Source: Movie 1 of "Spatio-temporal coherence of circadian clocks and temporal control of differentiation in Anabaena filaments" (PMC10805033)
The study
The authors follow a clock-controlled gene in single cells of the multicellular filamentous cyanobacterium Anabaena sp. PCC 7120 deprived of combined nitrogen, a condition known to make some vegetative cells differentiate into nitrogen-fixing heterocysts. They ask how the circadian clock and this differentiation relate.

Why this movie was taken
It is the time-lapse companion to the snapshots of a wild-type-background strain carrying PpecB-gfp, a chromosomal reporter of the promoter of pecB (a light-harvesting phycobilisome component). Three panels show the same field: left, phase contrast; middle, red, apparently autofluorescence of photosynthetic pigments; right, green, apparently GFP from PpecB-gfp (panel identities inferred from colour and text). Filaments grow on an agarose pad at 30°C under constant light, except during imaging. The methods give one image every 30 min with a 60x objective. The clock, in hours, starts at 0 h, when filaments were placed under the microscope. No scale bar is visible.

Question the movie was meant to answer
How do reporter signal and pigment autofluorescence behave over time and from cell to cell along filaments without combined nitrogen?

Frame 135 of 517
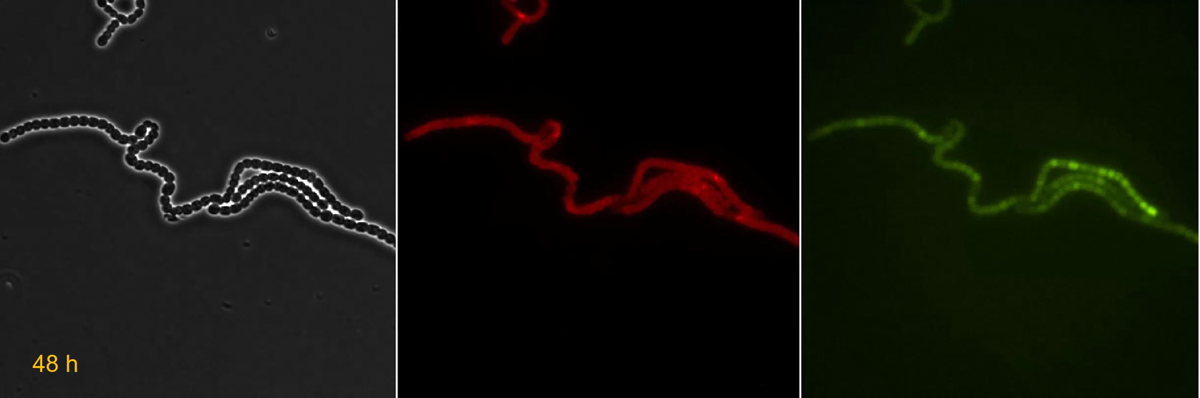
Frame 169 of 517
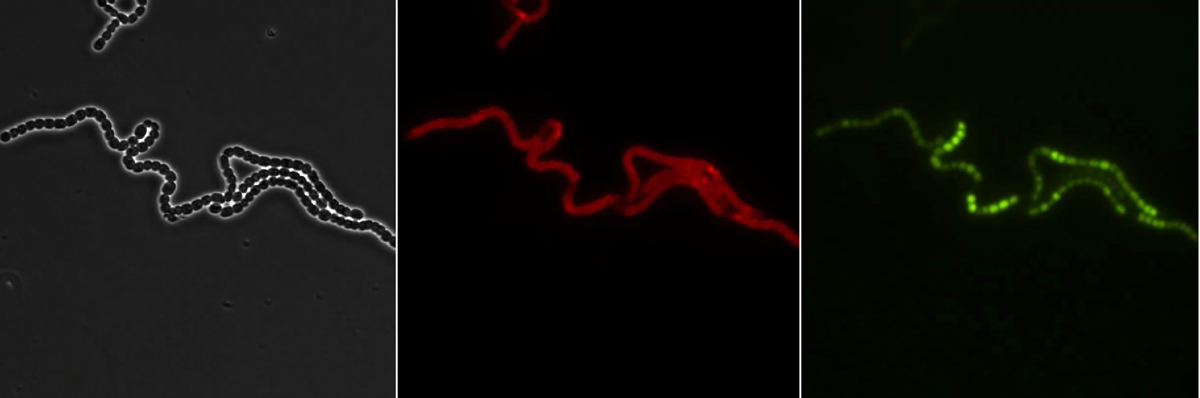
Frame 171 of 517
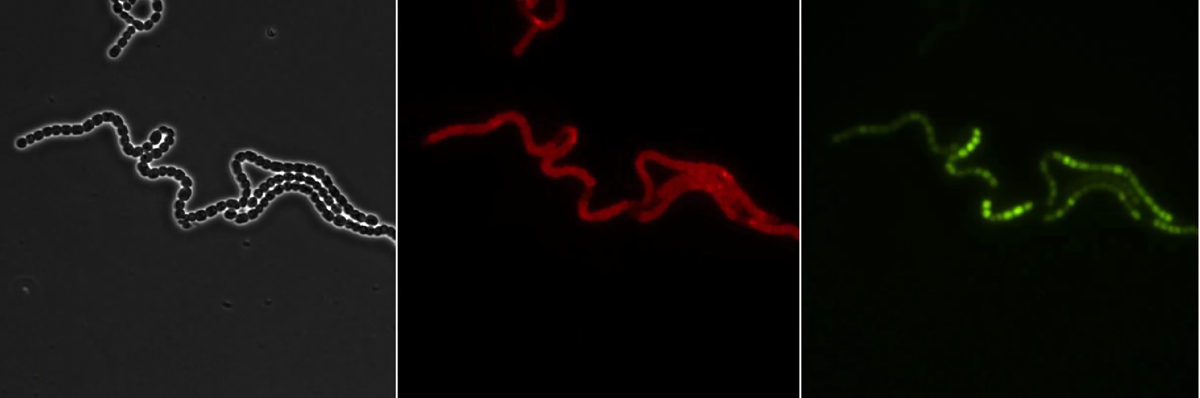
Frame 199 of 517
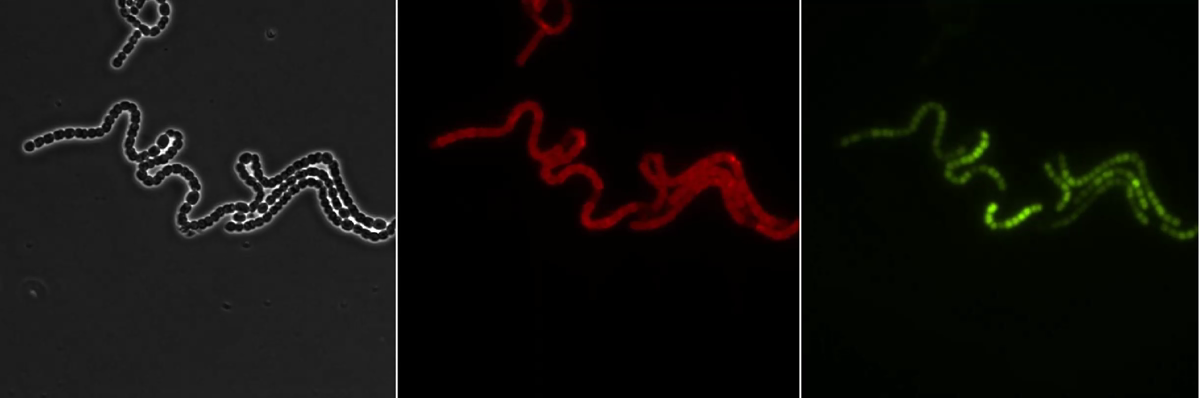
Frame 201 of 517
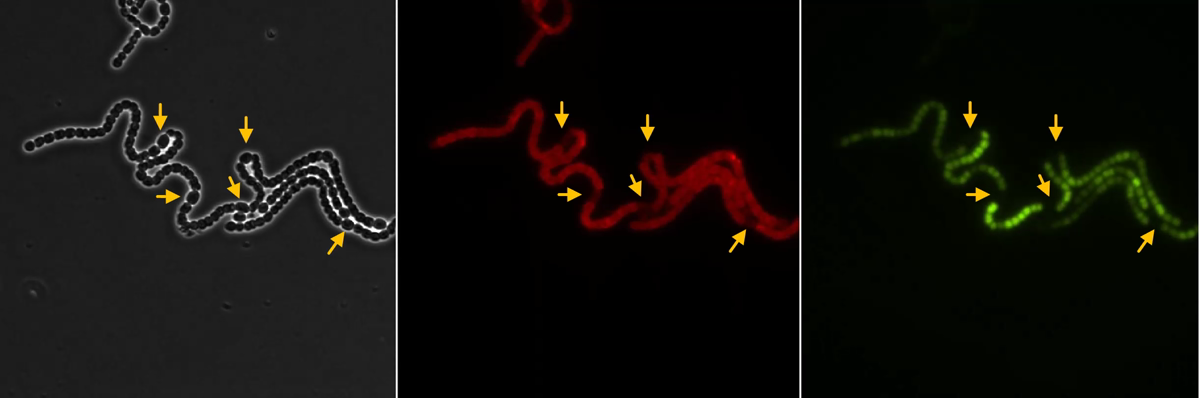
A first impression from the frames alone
Heterocyst-like sites coincide with borders between PpecB-gfp expression domains. Seen: around frames 163-207 the short run between the two pigment-poor sites is among the brightest GFP stretches and fairly even inside. GFP then changes at the sites, and the stretch beyond the lower bend and the strands on the bundle side follow different courses. Known: vegetative cells exchange molecules through septal junctions, and heterocysts have narrowed, specialised poles. Inference: a heterocyst may insulate the two vegetative intervals beside it, so each interval keeps its own clock phase or expression state. The alternative is that each interval tracks its own nitrogen status. The notes describe out-of-step stretches but do not test whether the domain borders fall on differentiated cells.

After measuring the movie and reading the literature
Some nitrogen-fixing cells separate differently glowing filament stretches
In this cyanobacterial filament a brightly glowing stretch of ordinary cells is bounded for some hours by two nitrogen-fixing cells, as the authors already report, but in this one movie such cells as a group were not clearly sharper borders than ordinary positions.

Anabaena starved of combined nitrogen turns some cells into heterocysts, which lose pigment and divide the filament into vegetative intervals. The first reader proposed that borders between bright and dim stretches of the PpecB-gfp reporter fall on these cells, and that heterocysts insulate the intervals.

What could not be shown comes first. Insulation is untested: no exchange was measured, and there are no mutant movies. The reader's own refuting test, distance-matched pairs, is inconclusive. My first version wrongly counted a cell before it had differentiated. Corrected, a step above two-fold occurs at 6 of 23 heterocyst-frames and 38 of 341 vegetative positions, with correlations of 0.37 and 0.68. Permutation within frames gives p=0.07; treating each of the five heterocysts as one case gives p=0.38. Two of the six large steps adjoin cells that look ghost-like later. By frame 251 correlations across and within are equal.

The pictured case is real. The lower-bend site (H2) and the site beside the bundle (H3) are enlarged with about half the red of their neighbours, and the run between them is among the brightest. Cells flanking H2 differ 1.6- to 3.1-fold in all five frames; those flanking H3 differ clearly at 163 and 177 and hardly by 236. The run is not even: it has a two-fold trough. A 2.3- to 2.8-fold step also lies inside the interval between H1 and H2, and H5 shows no clear step. Green display seems rescaled in each frame, so only contrasts within a frame are used.

Order of events differs. At H2 and H3 pigment loss comes before the contrast. At H4 a GFP change lay nearby before pigment fell; one case may be chance.

Weaker coupling across heterocysts remains the likeliest cause, mainly because of the paper's larger data and the earlier septal-mutant result. Local nutrition or lineage noise would also fit.

The paper makes discoordination between intervals a main result. It says heterogeneity is locked to the heterocyst pattern to a large extent and cites this movie; Fig. 1 shows the same bright run at 48 h; Fig. 2 plots within and between interval scatter; Table 1 gives 0.77 against 0.39; the Discussion suggests reduced communication between intervals. All six figures and Figs S1 and S2 were viewed. The finding is already published there, and this movie alone supports it only weakly.

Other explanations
1. Local metabolic or nitrogen status of each interval, without insulation (about 25%). For: H1-H2 left, H2-H3 left and H4-T left vary together across heterocysts (r about 0.7, normalised data); the paper itself offers metabolic state or demographic noise. Against: does not alone explain a step across one cell at H2. Not separable here. 
2. Lineage or clock noise, with heterocysts falling on or near borders partly by chance (about 20%). For: site-level p=0.38, the border inside H1-H2, bright sister-like pairs and the H4 order. Against: H2 stays a border in all five frames; H2 and H3 order is the reverse of H4. 
3. Visual gap: a dark heterocyst makes any change look like a border, and dying cells add one at H1 (about 5%). For: H5 is a gap with no step; H1 late. Against: H2 flanks differ truly. 
4. Display scaling, focus or repeated frames: scaling is real but cannot make a step within one frame; red is far more even.

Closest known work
PMC10805033 (source, opened and read): same movie, same claim, same suggested cause; it compares corresponding cells or interval centres, not cells flanking one heterocyst at matched distance. Nearest other paper, PMC8064755 (opened, passages only): same reporter with combined nitrogen, whole-filament coherence reduced in sepJ/fraCD mutants; no heterocysts. PMC7845620 (opened, passages only): communicating and noncommunicating cells coexist, fewer of the latter (16%) in diazotrophic cultures; no clock reporter. PMC5210496 (opened, abstract and opening only): septal exchange is diffusion. PMC4382288, PMC2756587, PMC8406292: search abstracts only, not opened. Left as new: only a small distance-matched measurement that is inconclusive, and one H4 case.

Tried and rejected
My first pooled correlation is withdrawn: it counted H4 as a heterocyst before pigment loss; a check replaces it. Import failure in a check. Tracking of H4 before frame 163 (including frame 155) and of all sites at frame 171 left the strand and was dropped. Time correlations in a check depend on frame-median normalisation and fractional position, so they do not show phase. Rejected: an even interior; borders only at heterocysts; every heterocyst a border. Untestable here: insulation, mutants, second reporter, H4 placement.

